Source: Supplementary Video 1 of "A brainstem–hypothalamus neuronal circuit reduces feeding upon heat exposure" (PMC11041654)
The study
The authors ask how acute heat affects feeding in mice, and whether tanycytes, cells lining the third ventricle of the hypothalamus with one long basal process, receive input from neurons.

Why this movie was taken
It is from paired experiments in acute coronal slices (250 µm) of hypothalamus from adult Rax-CreERT2::PC-G5-tdT mice, in which tanycytes carry the calcium sensor GCaMP5g (brighter when calcium rises). A neuron near the ventricle wall was patch-clamped and made to fire action potentials by current injection (30 pA, 100 ms in the figure legend; trains of 8 are also described) while GCaMP5g was filmed with a 40x water objective and a camera. One panel; false colour appears to run from black/blue (low) through purple and red to orange (high). No labels, clock, stimulus mark or scale bar are seen in the two frames checked, so the ventricle, patched neuron and stimulus time are not identified. Played at 50 fps; a related figure gives 300 ms between frames, not confirmed for this file.

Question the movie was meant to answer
Does the GCaMP5g signal change during the recording, and if so where, when and how does it develop?

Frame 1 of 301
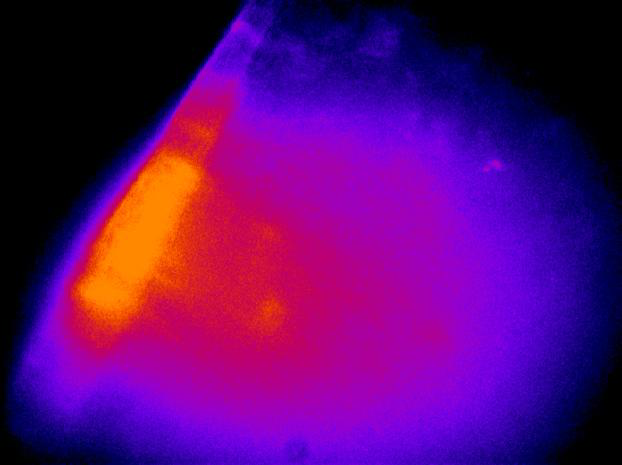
Tanycytes line the wall of the third ventricle, with cell bodies facing the cerebrospinal fluid and one long basal process running into the hypothalamus, where it can pass neurons and end on capillaries or other neurons. From other work, they sense metabolites and hormones and can raise cytosolic calcium through store release or entry from outside. The experiment asks whether signals also arrive from neurons: a patched neuron near the wall is made to fire, and if it drives tanycytes, by synaptic transmitter or less directly (spillover, potassium, other cells), calcium should rise and GCaMP5g brighten.

In this first frame, GCaMP5g is strongest in a band along the straight tissue edge, probably packed tanycyte bodies at the ventricle wall. Weaker, diffuse signal extends into the parenchyma, consistent with basal processes mixed with out-of-focus light, and the compact spots deeper in could be labelled somata or processes; no single process can be traced. The band's brightness does not show that these cells are active, since reporter expression and cell density also set it, and one frame gives no baseline. Much of the band sits at the top of the display scale, so a further rise there could be hidden. Whether the neuron has fired yet cannot be told.

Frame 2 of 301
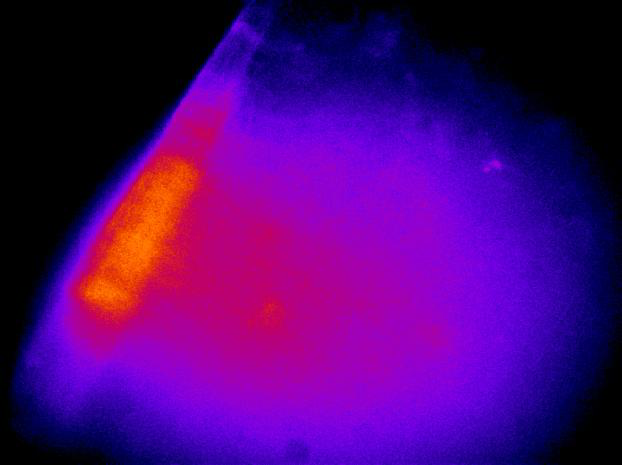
The tanycytes probably did not change their calcium over this single frame. GCaMP5g signal falls together in the band at the presumed ventricle wall, in the compact spot deeper in the parenchyma and in the diffuse light around them, with no front, delay or cell that departs from the rest. Calcium clearance by pumps and store reuptake would be expected to differ between cells and processes, and GCaMP5g itself takes hundreds of milliseconds to dim as calcium unbinds. A drop shared this widely fits a lamp or exposure settling, or fast initial bleaching, better than the end of a calcium transient, although one step cannot exclude a small calcium component.

The first frame is therefore a poor baseline for judging any neuronal effect. The band now sits mostly below the top of the display scale, with its brightest patch at one end, so a rise in these cells would be easier to see than my first note suggested.

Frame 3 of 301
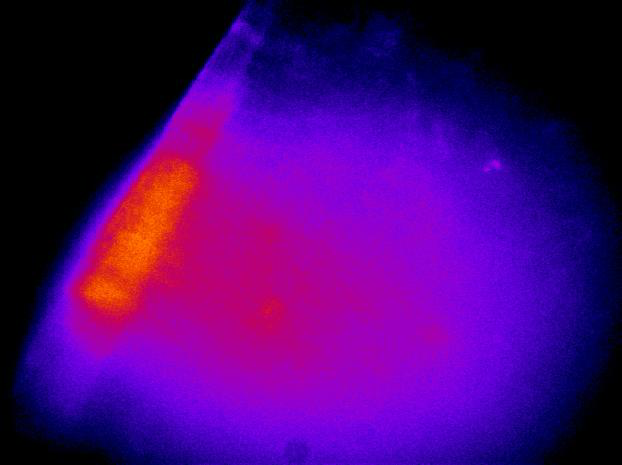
The tanycytes show no sign of a calcium response in this interval. GCaMP5g dims slightly again along the presumed ventricular band, in the compact spot deeper in the parenchyma and in the diffuse signal between them. The brighter patches within the band keep their places, and none brightens or spreads to neighbouring cells.

A second, modest shared fall makes a one-frame exposure glitch less likely and fits early bleaching or a lamp still settling. Tanycytes are known from other work to be coupled by gap junctions, so a coordinated return from raised calcium could also dim the band as a group. That would less easily explain the matching fall in the deeper spot, although light scattered from the band could contribute to it. If the neuron has already fired, it has produced no visible rise yet. A later response would have to be judged against this downward drift, which could mask a small, slow increase.

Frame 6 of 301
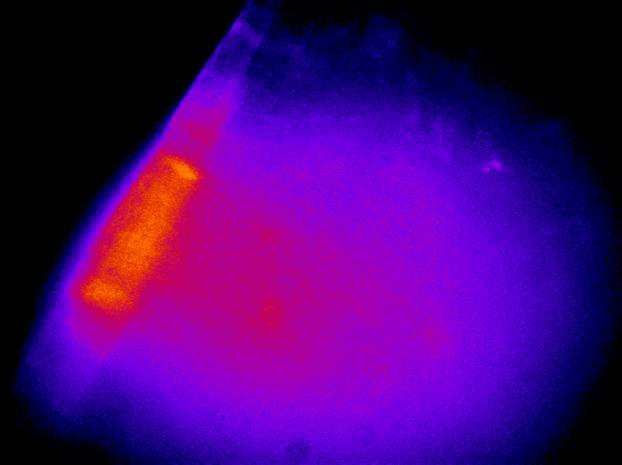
One tanycyte, or a tight group of them, has probably begun a calcium rise at the end of the band away from the persistently brightest patch. GCaMP5g there is faintly raised by frame 5 and clearly brighter by frame 6, while the rest of the band and the deeper spot stay level or dim slightly. A lamp change or bleaching would not brighten one place alone, and the surrounding tissue has not moved, so this is the first change that looks cellular.

The signal forms a short, narrow streak lying across the band, and it begins in the half facing the parenchyma: there it has reached about two thirds of its way by frame 6, while the ventricular half has barely started. Calcium entering or being released near the base of a tanycyte body, where the basal process leaves, would look like this, and that is the side on which a neuron could act. Neighbours have not followed, so any gap-junction coupling has not yet spread the response. The patched neuron could be the trigger, but without a stimulus mark, spontaneous activity remains possible.

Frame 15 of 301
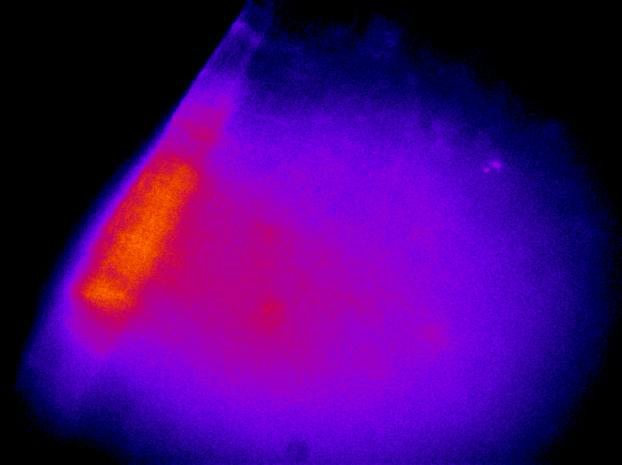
The tanycyte, or tight group of them, completes a brief calcium transient and returns close to rest. GCaMP5g in the narrow streak reaches the ventricular edge of the band by about frame 8, one or two frames after the half nearer the parenchyma, peaks around frames 8 to 9, fades through frames 11 to 13 and has almost merged back into the band by frame 15. The lag suggests calcium spreading from the base of the cell toward its ventricular end, by diffusion or by release from successive stores. If the 300 ms interval applies, the event lasted about 3 s. The fall probably reflects calcium being pumped back into stores or out of the cell, blurred by the sensor's slow unbinding.

The rest of the band and the deeper spot show no matching rise, so no wave visibly passed to neighbours, despite the gap-junction coupling known in tanycytes (PMC6275304). Such a confined response would suit a local neuronal input, but also a spontaneous event; repeats locked to the neuron's firing would help separate them.

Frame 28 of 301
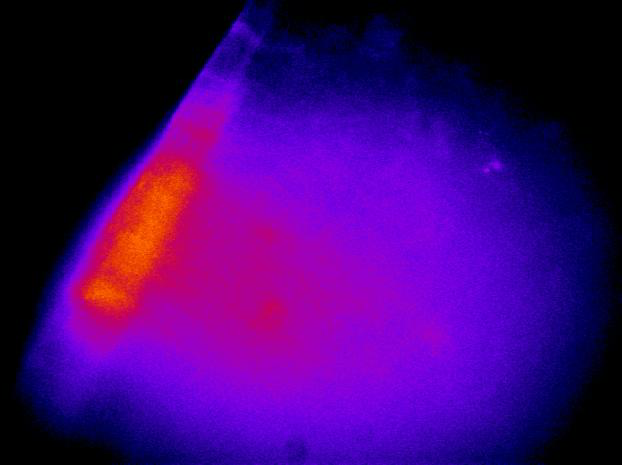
The tanycytes stay near rest, with no second calcium transient over these 13 frames (about 4 s if the 300 ms interval applies). GCaMP5g in the band dims very slightly, and no streak re-emerges or spreads to neighbours. The deeper spots in the parenchyma only flicker, with no sustained rise.

The short patch lying across one end of the band stays distinct from the cells beside it without clearly rising or falling. Steady contrast like this could come from more reporter or denser cells. A small calcium elevation left by the earlier event is also possible, since there is no clean baseline to compare it with.

The quiet argues against rapid, regular oscillation or a delayed wave through coupled tanycytes, at least on this timescale. It does not tell us whether the first transient was evoked, because the neuron may simply not have been driven again.

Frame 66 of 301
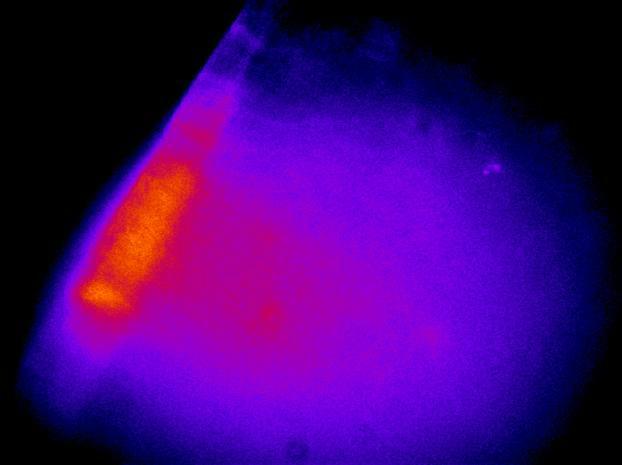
A whole group of neighbouring tanycytes, including the one that responded before, fires a second and much larger calcium transient. GCaMP5g first rises at frame 29 in cells just beyond the responsive end of the band; by frame 30 that end is strongly involved, and by frames 31 to 32 the activity covers a stretch of wall several streaks wide and saturates the display. It spreads along the wall within about 0.3 to 0.6 s at 300 ms per frame, then stops before the middle of the band. A common neuronal input reaching several cells would recruit them this fast, and so might local spread through gap junctions or released ATP. In tanycytes excited by sugars, ATP carries such waves from cell to cell (PMC5363357).

The group recovers in the order it was recruited: the cells beyond the band dim first, and the narrow streak from the first event is the last to fade, at frames 37 to 38. The event lasts about 3 s, like the first.

A slower, weak rise then appears in the middle of the band, toward the persistently bright patch, from about frame 48 to 62 with a peak near frame 54. At about 4 s it is longer and far smaller than the other two, as a few cells below the focal plane would appear. Activity is thus not limited to one end of the wall. Without stimulus times, driven and spontaneous events cannot be told apart.

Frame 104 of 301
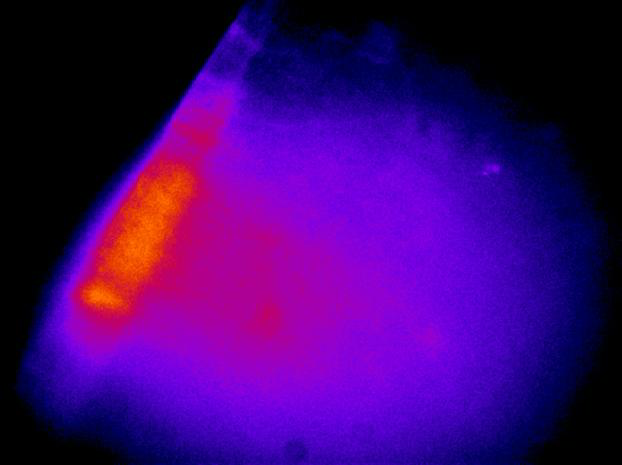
The tanycytes remain close to rest, with no full calcium transient seen across these 38 frames (about 11 s at 300 ms per frame). GCaMP5g holds nearly level in the band, its persistently bright patch and the diffuse parenchymal signal, while the faint deep spots vary no more than their usual flicker. The early decline has therefore largely stopped, leaving a steadier baseline than the opening frames gave.

In the last frame, the twice-active end of the band shows a slightly clearer streak running from the ventricular edge toward the parenchyma. This could be the start of another calcium rise in the same tanycyte or group, but it is too small to separate from flicker yet.

The pause is longer than the gap between the first two events, so this cell is not a regular, fast oscillator. Irregular spontaneous activity and unevenly timed neuronal firing both still fit.

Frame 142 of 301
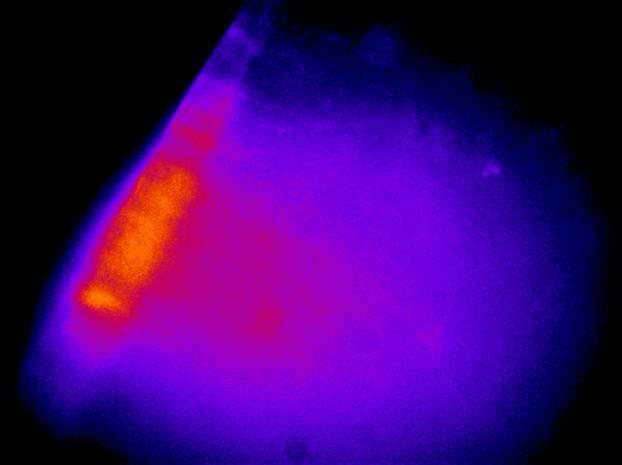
A different tanycyte, or small group, makes a distinct calcium rise early in this interval, partway along the band between the end that responded before and the persistently bright patch. GCaMP5g brightens there at frame 105, peaks at frames 107 to 108 and is back at rest by about frame 115, some 3 s at 300 ms per frame. The signal is a narrow streak across the wall with a faint tail into the parenchyma. It starts at the ventricular side, and the tail follows about a frame later, so calcium probably rises in a cell body and then in the first part of its basal process. That is the opposite order to the first event, so the trigger need not always arrive at the base of the cell. ATP or another signal acting near the ventricular face, or spontaneous store release in the body, could start it there.

The earlier responsive end, the bright patch and the deep spots do not join in, so this event stays within one place despite coupling.

A weak, slow rise also recurs in the middle of the band from about frame 123 to 133, close to where a similar one occurred before. The same few cells, perhaps out of focus, probably became active again. Neuronal drive and spontaneous release both remain possible.

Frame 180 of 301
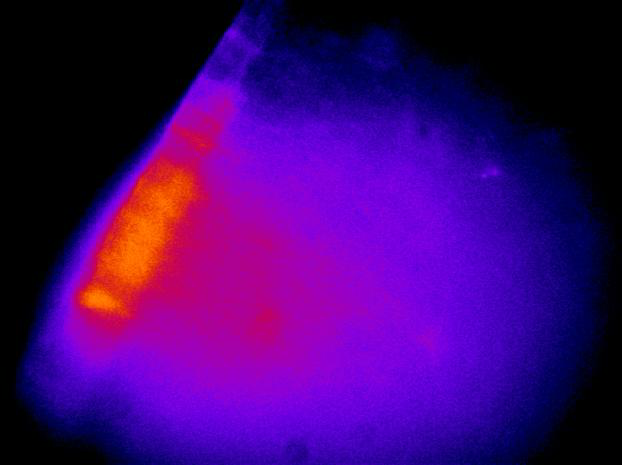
Cells beside the wall, just past the end of the band that carries the persistently bright patch, show a brief calcium rise late in this interval, after more than 10 s without a clear event. GCaMP5g increases there from frame 176, peaks at frames 178 to 179, when it is nearly half again its resting level on the display, and is already fading at frame 180. The change lasts under 2 s at 300 ms per frame and is broad and soft, with no strand or cell outline. It therefore probably comes from labelled cells or processes below the focal plane, and their identity as tanycytes is a guess. A lamp change is excluded because the rest of the parenchyma stays level.

The band itself does not flare. Its middle brightens slowly by a few per cent, and the tissue slides slightly along the line of the wall, so a changing focal plane is a likely reason, although a small calcium rise in some cells could be included.

This is the first clear event away from the earlier responsive half of the wall. Activity in separated places at separate times fits several independently active cells, or neuronal inputs that reach more than one group; no stimulus times are available to choose.

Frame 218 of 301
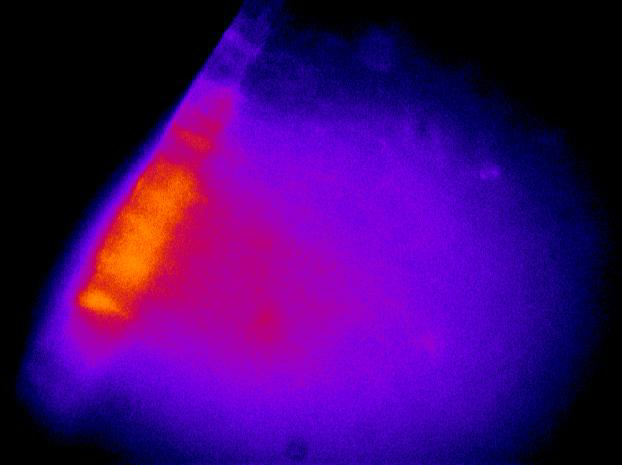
Tanycytes at the persistently bright patch become active in turn. The soft flare beside them is over by about frame 182, and GCaMP5g in the patch then steps up at frames 183 to 185 by about 10%, holds a plateau until frame 192 and declines over the next few frames. At roughly 3 to 4 s on a 300 ms interval, it is a small but sustained calcium rise. It follows the neighbouring flare within about 1 s, so one could have triggered the other, but a single pairing may be chance.

The deeper, out-of-focus source flares again at frames 197 to 199, more weakly and more widely than before. Over the same few frames one thin strip in the middle of the band brightens and does not return. That strip could hold raised calcium; a shift in focus could also reveal it, because the band as a whole is slowly brightening and sharpening while the tissue drifts along the wall line. The fixed step is faster than the drift, which leaves some room for calcium.

The end that fired early in the recording stays quiet, so activity has moved to other cells. In tanycytes, mixed timing and place like this would arise from irregular spontaneous release or from neuronal input to several groups.

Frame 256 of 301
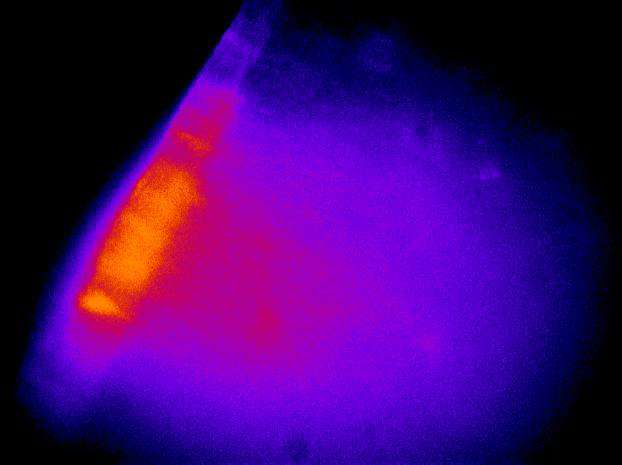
A single fine process, or small cell, deep in the parenchyma undergoes a calcium rise at the start of this interval. GCaMP5g brightens in a short, curved thread well away from the wall, deep to the end of the band that fired first. The rise begins around frame 217, peaks at frames 220 to 221 and falls by frame 225, with a faint tail to about frame 232, so the main part lasts under 3 s at 300 ms per frame. Its thin shape fits the far part of a tanycyte basal process, but it cannot be followed back to the wall, and another labelled cell is possible. The band shows no matching flare, so calcium here rises without a visible response in the cell bodies.

For the rest of the interval the tanycytes of the wall show no clear transient. The thin streak beyond the first responsive end keeps its place relative to the band and becomes crisper, while detail in the more distant parenchyma does not sharpen. This favours one labelled tanycyte, or its proximal process, coming into better focus, although a small sustained calcium rise in that cell remains possible.

Calcium events therefore occur in distal processes as well as in cell bodies. Terminals of a neuron on the process could cause that, as could spontaneous local release.

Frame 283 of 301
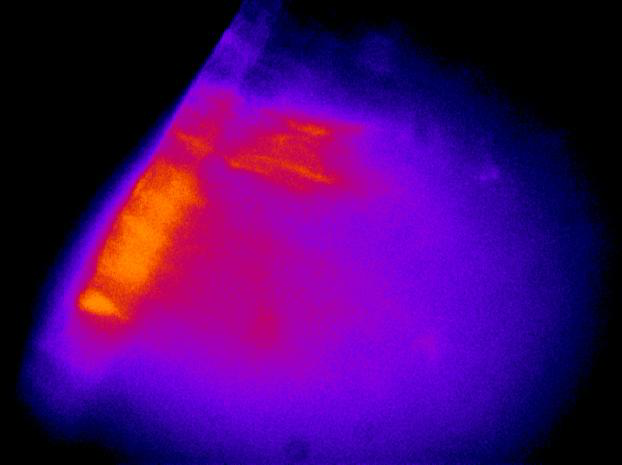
Several tanycyte basal processes, probably, undergo an abrupt calcium rise in the parenchyma, deep to the wall just beyond the end of the band that responded first. GCaMP5g is faintly and diffusely raised there from frame 276 and stays low for about 1.5 s (at 300 ms per frame). It then jumps between frames 281 and 283, filling at least two long thin strands and shorter ones between them. A lower strand stands out first, at frame 282; by frame 283 the upper strand is as bright and the lower one extends back nearly to the wall. The surrounding haze is probably scattered light or out-of-focus processes. The band and distant deep spots barely change and the tissue does not jump, so focus or illumination cannot explain it.

A faint forerunner followed by a jump would fit a small local calcium rise that crosses a threshold for store release, or input that begins weakly and then becomes a burst. Strands joining within a frame or so suggest a shared trigger or rapid coupling. Calcium rises mainly in the processes, with no matching flare in the presumed cell bodies. Neuronal input onto these processes would fit, as would spontaneous local store release, and labelled non-tanycyte cells are not excluded.

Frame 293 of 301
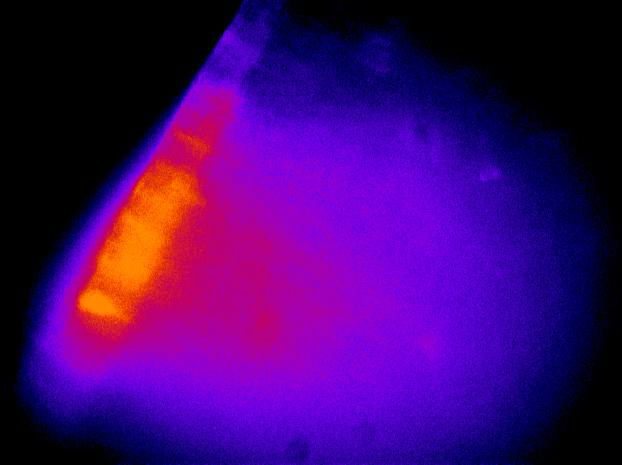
The presumed tanycyte processes clear their calcium quickly, and a second group at the far end of the band begins to rise. GCaMP5g in the strands, at its height at frames 283 to 284, has lost nearly half or more by frame 285, is faint at 286 and is gone by about 288, so most of the fall takes about 1 s at 300 ms per frame. That is close to what the sensor can follow, so calcium itself may have dropped faster. Thin processes have much membrane for their volume, which would help pumps clear them.

The lower strand dims first near the wall, while the upper strand and parts farther into the parenchyma linger briefly. A faint line reaching back toward the wall at frame 285 supports a tanycyte identity without proving it. The nearest band cells show no following flare.

From about frame 287 the wall around the persistently bright patch creeps up, and by frames 292 to 293 GCaMP5g there and in a soft halo around it is clearly raised. Calcium is probably rising in patch tanycytes or in cells just beneath them, outside the focal plane. It starts as the other event ends but at the opposite end of the band, with the tissue between unchanged, so the process event did not visibly travel there. A shared neuronal drive reaching both places at different delays is possible, as are two independent spontaneous events.

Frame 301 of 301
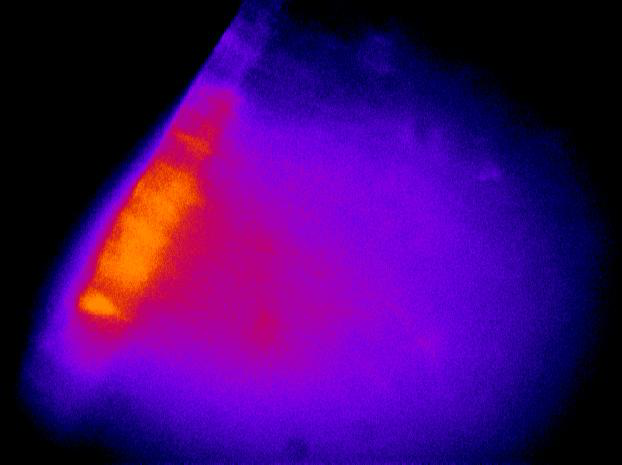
Tanycytes around the persistently bright patch complete one more calcium transient before the recording stops. GCaMP5g there peaks at frame 294, with a broad halo suggesting that much of it comes from cells below the focal plane, and it is mostly back at rest by frames 298 to 299. With its slow start the event lasts about 3 to 4 s at 300 ms per frame. The presumed processes that flared around frame 283 do not respond again.

Over the whole movie, calcium rises in brief, mostly reversible events scattered along the wall and into the parenchyma: a single streak, then a group of neighbours at one end of the band, another streak farther along, soft flares beside the other end, a fine deep process, a cluster of processes, and the bright patch itself. Most stay local. The second spread over several cells along one end of the wall within about half a second but did not run the length of the band.

Activity in many places at irregular times is what local neuronal inputs to different tanycytes, spontaneous release, or both would give. Showing that the patched neuron caused any of it needs its spike times and trials without stimulation.

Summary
Tanycytes line the third ventricle and send one long basal process into the hypothalamus, where neurons could reach them. Calcium released from stores or entering from outside brightens GCaMP5g, and pumps then restore rest. Times assume 300 ms per frame.

After a tissue-wide dimming in the first frames, probably lamp settling or bleaching, one tanycyte or tight group at one end of the presumed ventricular band raised calcium from frame 5 (about 1.5 s), peaked at frames 8–9 and was at rest by frame 15. At frames 29–38 (9–11 s) a larger event began just beyond that end and recruited neighbouring cells within one or two frames. A separate streak partway along the band fired at frames 105–115 (about 32–34 s). Later activity moved elsewhere: a soft, out-of-focus flare past the other end of the band at frames 176–181 and again at 197–199, the bright patch at frames 183–194, and a fine deep process at frames 217–225. A cluster of presumed basal processes rose faintly from frame 276, strongly at 282–284 (85 s), and recovered by 288. The bright patch rose once more and peaked at frame 294.

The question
Yes, GCaMP5g changes, in brief, local and mostly reversible events at several places. Frames 5–15 show the first rise and recovery best; frames 29–34 show the group event and its spread; frames 105–108 show a streak with a tail into the parenchyma; frame 178 shows the out-of-focus flare; frame 221 the deep process; frames 281–286 the process cluster; frame 294 the final rise. Weak, slow rises near frames 54 and 128 lie in the middle of the band. The shared dimming in frames 1–3 is probably not calcium.

The movie answers where and when, within the focal plane. It does not show whether the neuron caused the events: stimulus times and the patched neuron are not marked. Spontaneous activity is a real alternative, because the paper's recordings labelled as baseline also contain small, brief local rises.

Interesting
First, calcium rose in presumed processes (near frames 221 and 283) without a matching flare in the band of cell bodies, whereas the streak at frame 105 began at the ventricular side and entered the parenchyma a frame later. The first event went the other way, from the basal side to the ventricular edge. Tanycyte processes may handle calcium as a separate compartment, perhaps where neuronal input arrives. I am fairly sure of the locations and less sure of the cell type. Filling single tanycytes with dye and imaging them by two-photon microscopy, with transmitter receptors blocked, would test this.

Second, one event (frames 29–38) spread to several neighbours along the wall in about half a second, while the others stayed local, although tanycytes are gap-junction coupled through connexin-43 (PMC6275304). A shared input, coupling or released ATP could recruit the group; waves carried by ATP are known in tanycytes excited by sugars (PMC5363357). Gap-junction and ATP-receptor blockers, with faster imaging, would separate these.

Third, the band and a thin streak beyond it grew slowly brighter and crisper while the distant parenchyma dimmed or lost detail and the tissue drifted along the wall. This is probably a changing focal plane, but one strip in the middle of the band stepped up within a few frames near frame 197 and stayed raised, so some lasting calcium rise is possible. A calcium-insensitive reference such as tdTomato, imaged in the same cells, would separate them.

